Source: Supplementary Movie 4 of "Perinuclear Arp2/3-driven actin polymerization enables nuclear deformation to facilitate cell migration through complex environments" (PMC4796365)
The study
The authors load immature mouse bone-marrow-derived dendritic cells into microfabricated channels (about 7 µm wide and 5 µm high) interrupted by narrower constrictions of defined size, film the cells migrating spontaneously, and test which parts of the cytoskeleton matter for getting through.

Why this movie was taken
It compares untreated cells in 20 µm long constrictions of different cross-sections. According to the caption these are 5 x 4.8, 3 x 4, 1.5 x 3 and 1 x 2.2 µm; title cards announce the size (the first card says 5 x 5 µm). The cells express LifeAct-GFP, which labels F-actin (green), and DNA is stained with Hoechst (red). Low-resolution time-lapse, 20x objective. Each movie is followed by a zoom on a single cell; in the zoom that ends the file, the merge is above and Hoechst alone (grey) below. Clock in hours:minutes; scale bar in that last zoom 15 µm. The channel walls are not visible in that view.

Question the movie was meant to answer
Where is F-actin in the cell, relative to the nucleus, as cells meet constrictions, and does this differ with constriction size?

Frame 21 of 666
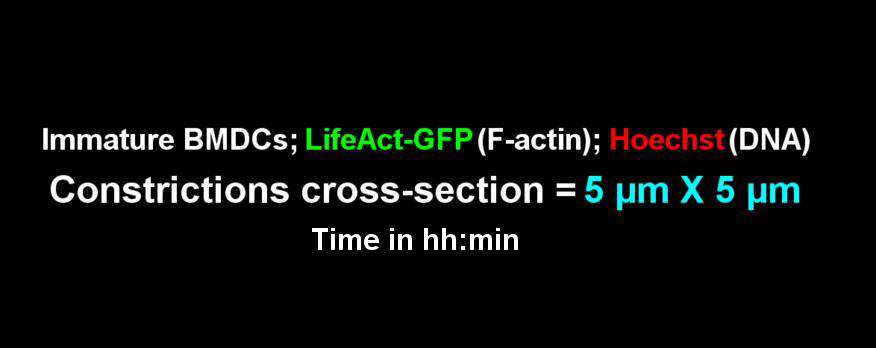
Immature dendritic cells patrol peripheral tissues, sampling antigen as they squeeze through gaps often narrower than their own nucleus. Work on confined leukocytes shows that they need little specific adhesion: actin polymerising at the front extends the cell and carries antigen uptake, while myosin II contracts the cortex, mostly at the rear, and pushes the cell body forward. The cytoplasm deforms easily. The nucleus, the largest and stiffest organelle, resists because of its lamina and packed chromatin, so it usually sets the limit on passage.

Here LifeAct-GFP reports where actin filaments concentrate and Hoechst reports the position and shape of the nucleus. Their relative positions can show whether F-actin stays at the front or cortex or gathers near the nucleus when space runs out, although LifeAct alone cannot show what force that actin exerts.

No cell is in view yet: the card announces untreated immature cells in the widest constriction, 5 x 5 µm (4.8 µm in the caption). This is only slightly narrower than the 7 x 5 µm channel, so the nucleus should need little deformation, probably making this the low-confinement reference for actin distribution against which the tighter gaps can be judged.

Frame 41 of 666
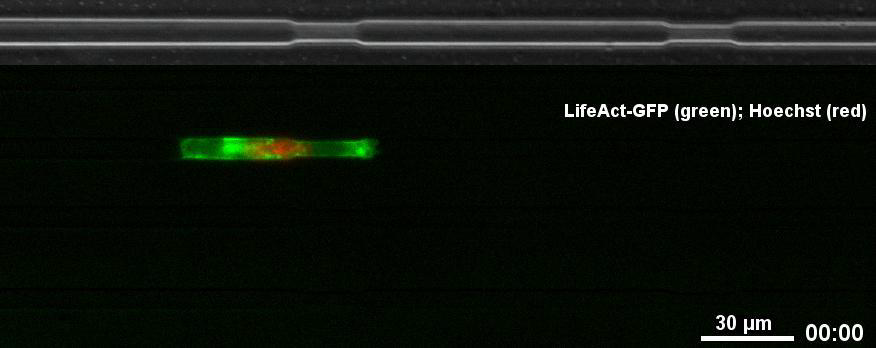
The dendritic cell has spread along the channel as a plug about 60 µm long and already spans the first constriction. One end reaches just beyond the exit, while the nucleus sits at the entrance, its Hoechst signal tapering into the gap. Cytoplasm has therefore passed through ahead of the bulk of the nucleus, as expected if the nucleus is the harder part to fit.

LifeAct-GFP marks F-actin in several places: a strong patch in the wide channel on the side of the nucleus away from the gap, thinner cortical lines along the walls, and a spot at the tip beyond the exit. The segment inside the constriction is dimmer, with no strong accumulation around the nucleus there. If the cell is heading through the gap, the tip spot probably reflects protrusive actin and the larger patch contractile or endocytic actin behind the nucleus. A single time point (00:00) cannot establish direction, so front and rear remain provisional.

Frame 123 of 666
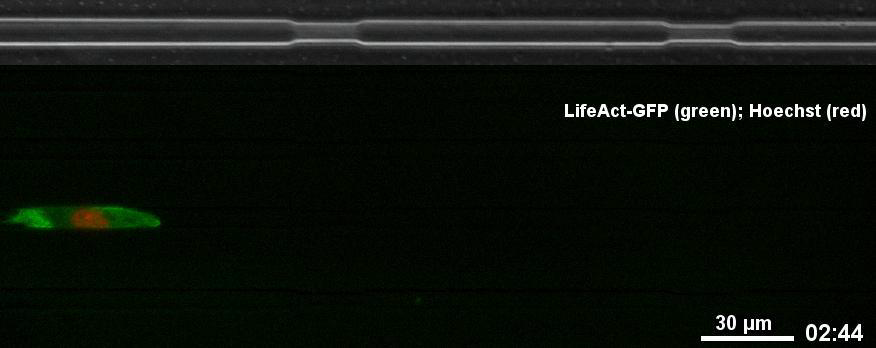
Dendritic cells cross the 5 x 5 µm gaps in both directions, so this size hardly obstructs the nucleus. The first cell's nucleus travels about 155 µm in 28 minutes, at 5 to 6 µm/min, ahead of its intense LifeAct patch, which supports the provisional polarity. The patch is not confined to the rear, however: from 00:12 it spreads over the nucleus while still in the wide channel, covers it at 00:24 as a narrow nuclear lobe enters the second gap, and fills the gap behind it at 00:28. It may be contractile actin pushing from behind, but myosin is not shown.

Two cells in tandem then clear the second gap within about 24 minutes, their nuclei barely changing length.

From 01:16 a cell coming the opposite way takes about 72 minutes for 220 µm, some 3 µm/min, sending long protrusions from either end. Its nucleus lingers in the open channel (01:40 to 01:48) as well as near the gaps and stays 13 to 17 µm long throughout, so unstable polarity probably slows it, not nuclear resistance. The cell now in the wide channel has cortical F-actin, enriched at one end, and a compact nucleus.

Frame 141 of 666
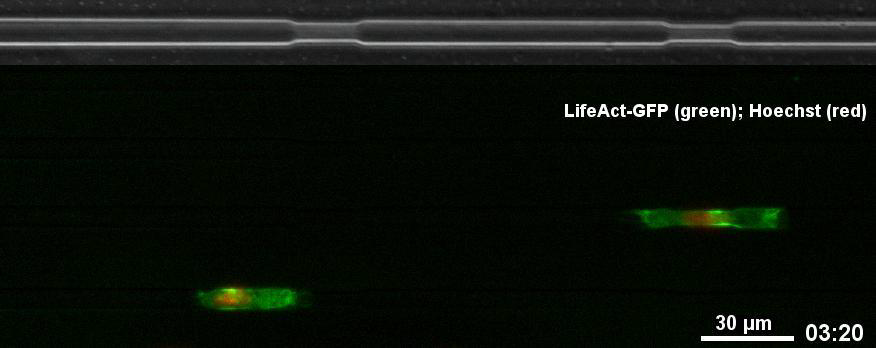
The dendritic cell carries its nucleus through the first 5 x 5 µm gap without visible arrest. The nucleus creeps at about 1 µm/min between 02:48 and 02:52, then speeds up to nearly 8 µm/min by 02:56, while still in the open channel, and keeps 6 to 8 µm/min through the gap until 03:04. The gap neither slows it nor triggers the acceleration, and by 03:20 the nucleus lies inside the second gap, only modestly narrowed. This gap therefore probably demands little nuclear deformation.

F-actin changes ends as the cell speeds up: the strong patch seen at 02:44 to 02:48 proves to be at the rear, yet from 02:56 LifeAct is richest at the front while the rear thins to a tail. A fixed rear actin patch is thus not required for movement. In the second gap, bright LifeAct lines flank the cytoplasm just ahead of the nucleus, perhaps cortex compressed against the walls.

A second cell shows LifeAct overlapping its nucleus while still in the wide channel, so such overlap need not be induced by a constriction; out-of-focus cortex above or below could contribute.

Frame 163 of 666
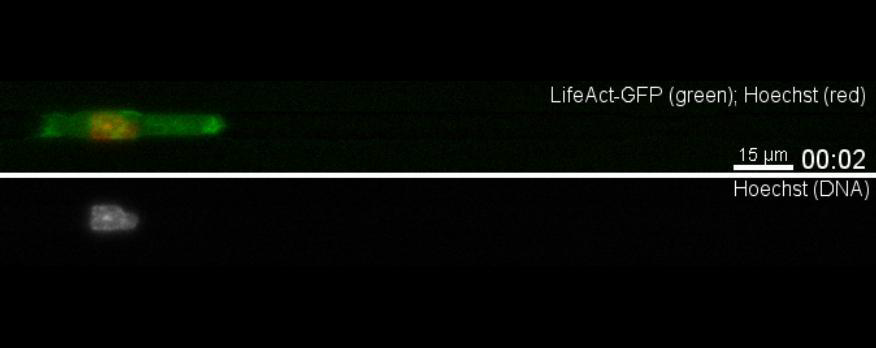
The dendritic cell in this zoom appears to be starting to fit its nucleus into the 5 x 5 µm gap. Hoechst alone shows a blunt nuclear body about 7 µm wide, close to the channel width, and a narrower lobe of about 4 to 5 µm pointing into the slimmer part of the cell. The walls are not visible, but that slimmer part is roughly 20 µm long, so it probably marks the constriction, with cytoplasm already filling it ahead of the nucleus. Even this wide gap therefore seems to mould the nucleus modestly, although a pre-existing lobe cannot be excluded.

LifeAct is brightest at the tip of the slim segment and also marks the opposite end and the cortex beside the nucleus. The tip is probably protrusive F-actin, if the cell is heading that way. Patchy LifeAct also overlaps the nucleus, but cortex above or below it could explain this. No dense actin collar surrounds the narrowed lobe. One time point cannot show direction or speed.

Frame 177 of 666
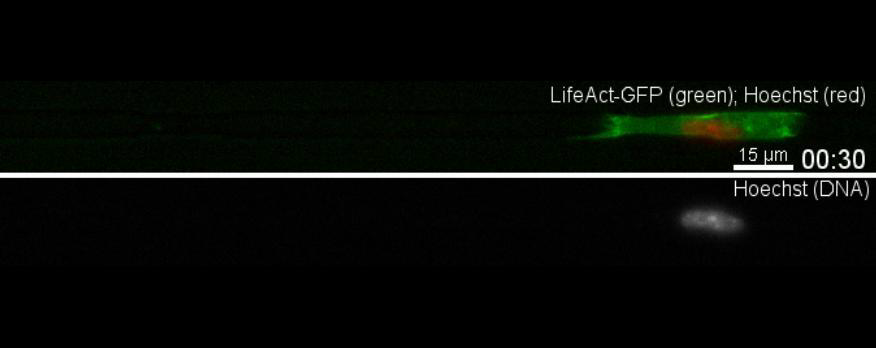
The dendritic cell carries its nucleus past two 5 x 5 µm gaps in 28 minutes, about 150 µm at roughly 5.5 µm/min. This confirms the polarity guessed at 00:02. The slim segment ahead of the nucleus at 00:26 lies behind it at 00:30, so the second passage takes no more than 4 minutes, as does the first. Nuclear speed is about 8 to 10 µm/min across each gap but only about 3 µm/min from 00:06 to 00:22 in the wide channel. The pauses therefore probably reflect intrinsic motility fluctuations, not nuclear obstruction.

LifeAct-rich actin shifts between poles: front at 00:06, rear at 00:14, front again at 00:22, then the tip entering the gap. Cortical actin runs beside the nucleus, but no persistent perinuclear accumulation forms during passage. The nucleus becomes a smooth oval by 00:14, yet grows a similar narrow front lobe at 00:22, well before the next gap, so my earlier reading of that lobe as gap-moulded is weakened.

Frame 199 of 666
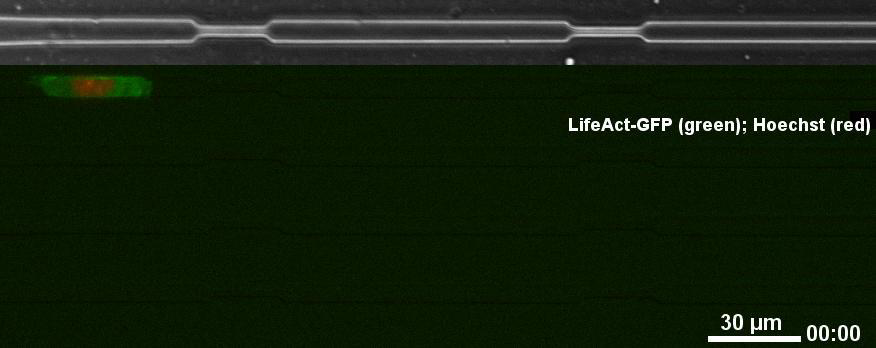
The test now becomes harder for the nucleus: a different dendritic cell faces 3 x 4 µm constrictions, about half the cross-section of the previous gaps. At 00:00 it is about 36 µm long and still in the wide channel, its nearer end roughly 13 µm short of the first gap. Its nucleus, about 14 by 6 µm, is wider than the 3 µm opening, so passage would require real deformation. If it is about 5 µm tall and keeps its volume, it would need to stretch to roughly 18 µm or more, nearly filling the 20 µm gap.

LifeAct-GFP marks both ends and the edges, somewhat more strongly at the gap-facing end, while a faint tail extends from the other. This polarity suggests movement toward the constriction, but one time point cannot confirm it. F-actin shows no clear perinuclear concentration, giving a pre-contact baseline: any later enrichment around a squeezed nucleus could then be linked to confinement.

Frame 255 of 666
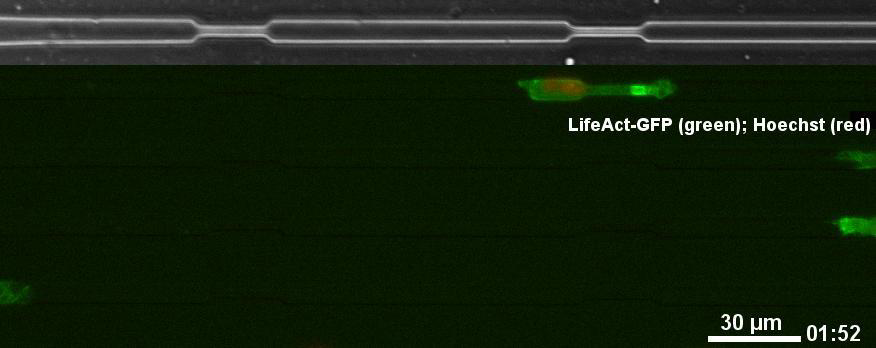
Dendritic cells still get their nuclei through 3 x 4 µm gaps within about 8 minutes, but the nuclei deform strongly. The first cell covers about 250 µm by 00:36 at roughly 7 µm/min, so its passage was not globally slowed. At 00:36 another nucleus fills the first gap as a thread about 25 µm long.

The clearest setbacks come when cells meet. At 01:00 a nucleus threaded into the second gap faces an oncoming cell; by 01:04 it has backed out, and at 01:08 the other nucleus threads through after it. If cells cannot overtake in this channel, the intruder then reverses and re-crosses by 01:20. A second meeting, beyond the first gap at 01:20, leaves one nucleus back inside that gap at 01:24. Threading is thus reversible, and contact probably repolarises the cells.

Bright LifeAct lines flank the squeezed nuclei at 00:36 and 01:16, with dimmer gap cytoplasm farther ahead at 01:16. The link is modest, because LifeAct also brightens against unsqueezed nuclei in the wide channel (00:40, 01:28), and at 01:52 the brightest actin lies near the exit, far ahead of the nucleus. Nuclei look plump again in the open channel, implying largely reversible deformation.

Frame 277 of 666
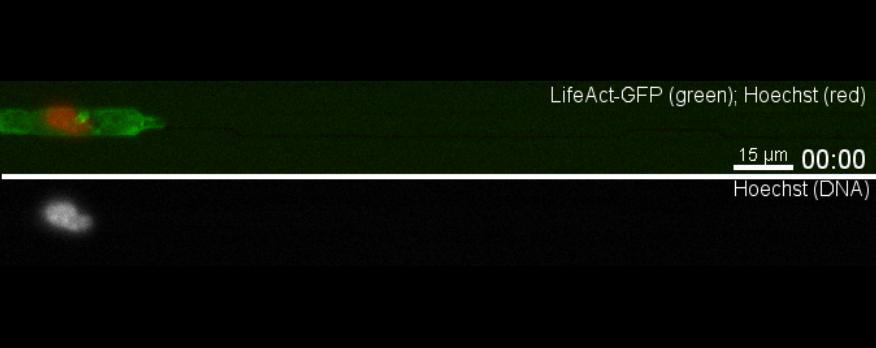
The dendritic cell in this 3 x 4 µm zoom is probably just probing the constriction, with its nucleus still unsqueezed. Its cytoplasm fills the wide channel and narrows to a short tip, about 6 µm long and 2 to 3 µm wide. Faint traces of the channel suggest the tip has just reached the first gap, while the nucleus lies roughly 15 µm short of it. If the cell is heading that way, soft cytoplasm again meets the gap first.

LifeAct marks F-actin along the cortex and toward the tip, but also in a compact spot beside the nucleus, where a smaller lobe joins the main nuclear body. Hoechst shows that two-part shape before the nucleus meets the gap, so neither the lobe nor a local perinuclear actin spot requires nuclear squeezing. The spot could be endocytic actin or cortex above or below the nucleus. Only actin that spreads along the nucleus during passage would strengthen the link to confinement. Direction and speed cannot be judged at 00:00.

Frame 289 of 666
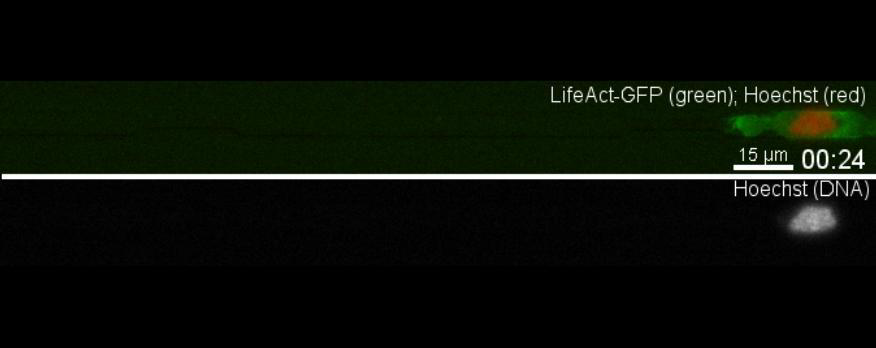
The dendritic cell carries its nucleus through both 3 x 4 µm gaps, covering about 190 µm in 24 minutes at nearly 8 µm/min, so the provisional heading was right and this confinement causes no visible arrest. At 00:04 the nucleus is stretched to about 20 µm, with a thin portion inside the first gap and a slightly wider rear, while cytoplasm has already re-expanded beyond the exit. It is still elongated outside the gap at 00:08 but compact by 00:12, so it probably recoils over minutes. It clears most of the second gap between 00:16 and 00:20.

LifeAct now meets the test set earlier: F-actin forms a bright line along the squeezed nucleus at 00:04, fades there at 00:08 to 00:12, brightens beside the nuclear front at the second entrance at 00:16, and follows the narrowed rear at 00:20. This repeated, transient enrichment strengthens the link to nuclear confinement. The actin may help deform the nucleus, but compressed cortex could contribute and timing alone does not prove force.

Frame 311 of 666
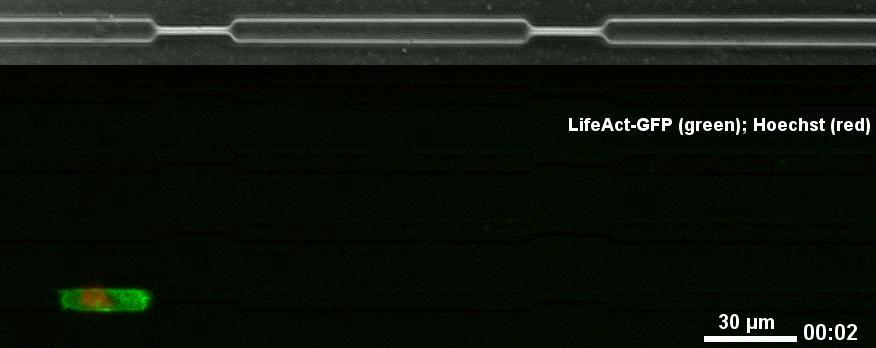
The challenge now tightens sharply: a different dendritic cell faces a 1.5 x 3 µm constriction, just over a third of the 3 x 4 µm cross-section. Its nucleus is about 9 by 6 to 7 µm. If it is roughly 5 µm tall and keeps its volume, it would have to stretch to about 34 µm, longer than the 20 µm gap itself, so parts should bulge outside while the middle is inside. Passage here would therefore test nuclear deformation much harder.

At 00:02 the cell, about 29 µm long, has its blunt end at the gap entrance, with no clear cytoplasmic tip inside yet, and its nucleus still some 15 µm back. LifeAct outlines the cortex and is stronger at the gap-facing end, suggesting a protrusive front. A dim pocket between nucleus and front could be a macropinosome, which immature dendritic cells often form. No dense F-actin surrounds the nucleus, giving an unsqueezed baseline; direction is not yet established.

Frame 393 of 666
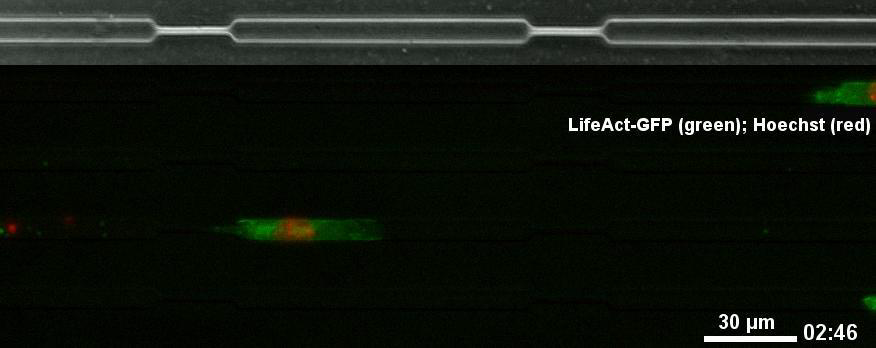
Dendritic cells can thread their nuclei through 1.5 x 3 µm gaps, but threading is slow and reversible. The first cell clears both gaps by 00:54, about 185 µm at under 4 µm/min; a later one in its neighbouring first lane needs about 40 minutes for the first gap and 30 for the second.

Other nuclei enter and withdraw. In the second lane a nuclear thread about 30 µm long reaches the exit at 01:10 but is outside again by 01:18. In the third, a lobe about 13 µm deep at 01:18 is pulled out by 01:26. In the fourth, a nucleus spans the gap as a dumbbell of about 33 µm from 01:54 to 02:22, yet lies whole before the entrance by 02:30. No oncoming cell is visible beyond these gaps, so nuclear resistance or spontaneous repolarisation could be responsible.

LifeAct marks bright paired F-actin lines along squeezed nuclei and just ahead of them, already at 01:50 with another nucleus only at the entrance. A nucleus-free protrusion is dim at 00:54, but the second-lane gap stays at least as bright after its nucleus has left (01:18 to 01:22). Wall compression alone therefore explains this poorly, a nucleus inside is not needed to sustain the actin, and the actin does not guarantee passage.

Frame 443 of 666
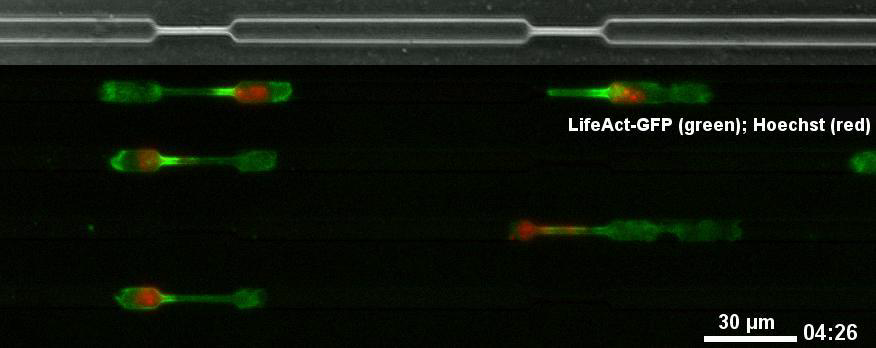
Dendritic cells now give a partial time order for the perinuclear actin. In the first lane, a short nuclear lobe enters the first gap at 03:14 with bright LifeAct beside it, then largely withdraws by 03:26 while the actin lengthens ahead of it, reaching the exit end by 03:42. The nucleus re-enters from 03:38, is a thread flanked by bright lines at 03:50, and is through and plump by 04:06. F-actin thus fills the gap well before the successful entry, but it first appears together with the nuclear lobe, so which triggers the other stays open.

In the third lane a nucleus spanning the second gap at 03:14, about 34 µm long, is out by 03:26 and travels back to the first gap by 03:46, with no partner in view. A fourth-lane cell moving the opposite way crosses both gaps in about 24 minutes, so this size does not always slow passage.

The first-lane cell meets an oncoming one: a dense LifeAct band marks their contact at 04:10, and by 04:18 they are parting. Contact-induced repolarisation is likely there. At 04:26 the right-hand cell's bright trailing segment again shows that gap F-actin is not always ahead, while nuclei in the second and fourth lanes wait beside bright actin.

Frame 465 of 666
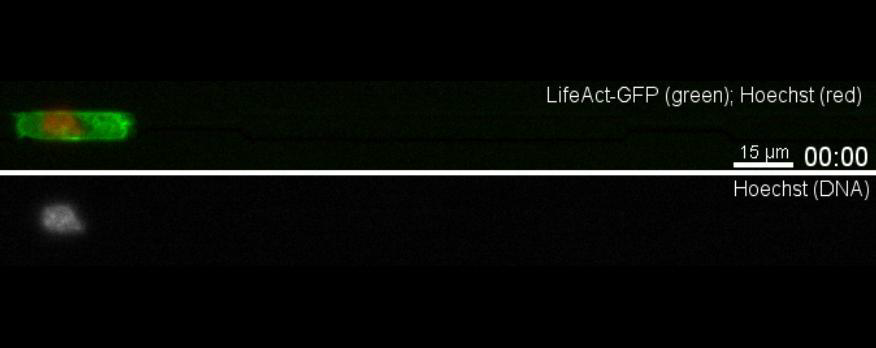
The dendritic cell in this zoom, still in the 1.5 x 3 µm series, is poised at the first constriction with its nucleus unsqueezed. It is about 29 µm long and fills the wide channel; faint wall traces place its blunt end at the gap entrance, with no protrusion visible inside. Its nucleus, about 11 by 7 µm, lies some 11 µm behind. Position and size match the cell seen at 00:02 in the wide view, so this is possibly the same cell and not an independent example.

LifeAct is strongest in the gap-facing cytoplasm and along the cortex, as expected of a protrusive or endocytic front, with no dense actin at the nuclear front. The nucleus already has a small point toward the gap, so that shape needs no squeezing. This gives a baseline for the proposed sequence: F-actin should build ahead of the nucleus when it reaches the entrance. One time point cannot establish direction.

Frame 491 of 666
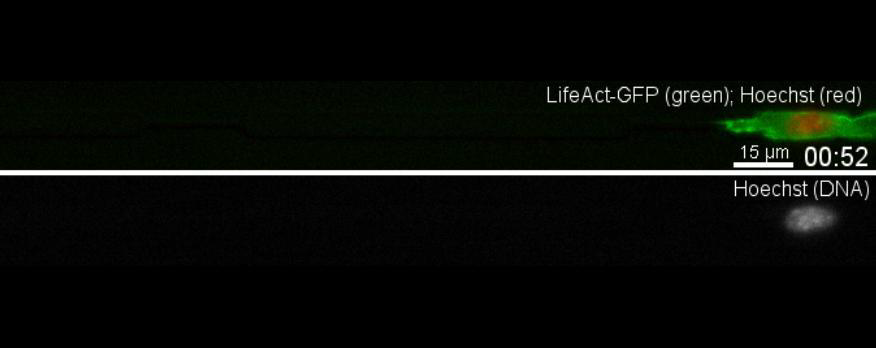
The dendritic cell drives its nucleus through both 1.5 x 3 µm gaps, about 190 µm in 52 minutes. The first gap takes about 20 minutes and the second at most 8, so one nucleus can pass equal gaps at quite different speeds. Timing and distance match the first wide-view cell, so this is probably the same example, not independent support.

By 00:04 the nucleus already has a plump rear lobe and a short thread inside the gap, with bright LifeAct beside and ahead of it; whether actin or nucleus arrived first within those 4 minutes cannot be told. By 00:16 it spans about 30 µm, near the predicted stretch. At 00:20 it still trails a thread, and by 00:24 it is a 12 µm oval beyond the exit, so recoil takes only minutes.

Bright paired LifeAct lines run along the nuclear thread, while cytoplasm beyond the exit stays dim. After the nucleus exits, F-actin stays bright in the trailing segment through 00:32, while the nucleus advances only about 7 µm, perhaps because the rear is slow to retract. Gap actin can therefore outlast nuclear squeezing. At 00:44 the lines beside the stretched nucleus are weaker and the rear is bright, so the enrichment varies even within one cell.

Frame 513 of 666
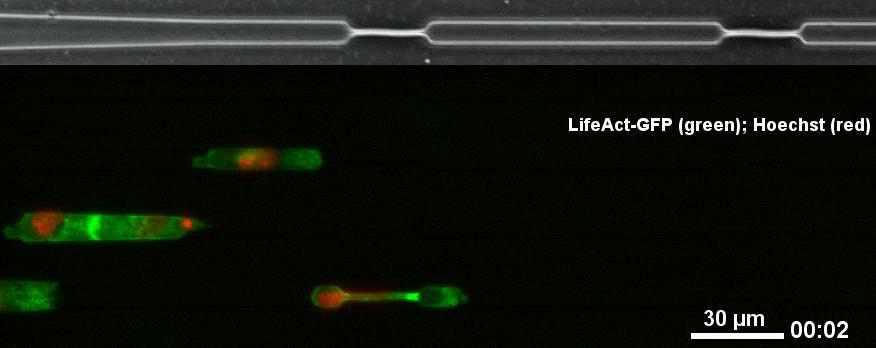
The dendritic cells now face the severest test, 1 x 2.2 µm gaps with about half the previous cross-section. A gap 20 µm long holds only about 44 µm³, whereas a nucleus of a few hundred µm³ cannot fit inside at once. It would have to bulge on both sides while chromatin is threaded through. One cell is already doing part of this at 00:02: its nucleus keeps a plump lobe at the entrance and sends a thread about 18 µm into the gap, with cytoplasm re-expanded beyond the exit.

The brightest LifeAct in that cell is a compact segment just ahead of the nuclear tip, still inside the gap, while F-actin beside the thread is weaker. This fits actin assembling at the nuclear front, assuming the cell heads toward the exit. Another cell, unsqueezed, also shows LifeAct overlapping its nucleus. A bright actin band between two nuclei probably marks two cells in contact; the small, intense Hoechst body near one end may be engulfed debris.

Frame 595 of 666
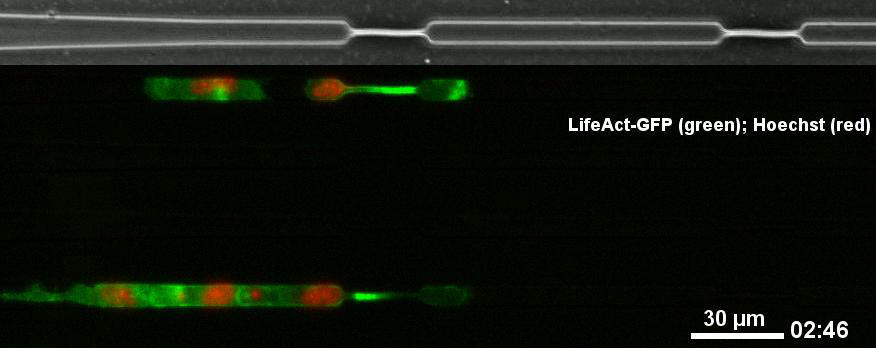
At 1 x 2.2 µm, the nucleus becomes the main barrier for these dendritic cells: in the wide view no nucleus completes the passage by 02:46. The one already threaded at 00:02 comes closest. Its tip reaches the exit at about 00:18 and its front lobe grows until about 00:34, but by 00:42 most of that lobe has emptied back and the rear lobe has swollen, and by 00:46 the nucleus lies whole before the entrance. Three cells have queued behind it, but whether they trigger the withdrawal is unknown.

Other nuclei mostly stay plump while cytoplasm reaches through the gap. In the second lane one waits at the entrance for about an hour before the protrusion shortens (01:22) and it moves back. In the first lane a thin nuclear lobe pushes about 11 µm into the gap at 02:30 but is half withdrawn by 02:46.

LifeAct-rich F-actin builds in the gap even with the nucleus several µm short (00:30, 01:54), so neither nuclear entry nor close nuclear contact seems necessary, and such actin does not guarantee passage. At 02:46, bright stretches end abruptly beside dim gap cytoplasm, favouring local, probably branched, actin assembly over wall compression alone.

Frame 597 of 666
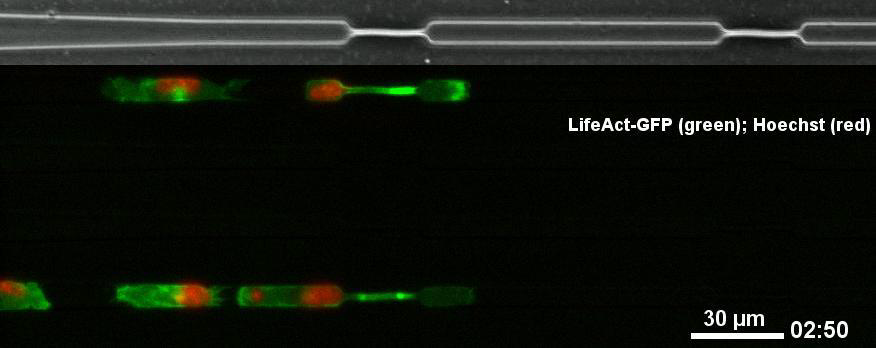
The dendritic cells queued behind the 1 x 2.2 µm gap back away while the two leaders stay blocked, so the train breaks up within 4 minutes. In the upper lane the follower's nucleus retreats about 12 µm. In the lower lane the middle nucleus moves back about 8 µm and the rearmost, if it is the same cell, about 35 µm, near 9 µm/min. The middle cell now has LifeAct-rich cytoplasm on the side away from the gap, with its nucleus behind and thin strands trailing, suggesting that it has repolarised, perhaps after contact with the cell ahead.

Both leaders' nuclei stay plump at the entrance, with cytoplasm still beyond the exit. Losing the neighbours therefore brings neither advance nor retreat over this interval, so crowding alone probably does not hold them there.

F-actin in the gaps keeps rearranging: the lower leader's short bright segment becomes a longer, patchy one nearer the exit, while the upper leader's shortens toward the exit. This supports local turnover, but it does not draw either nucleus in.

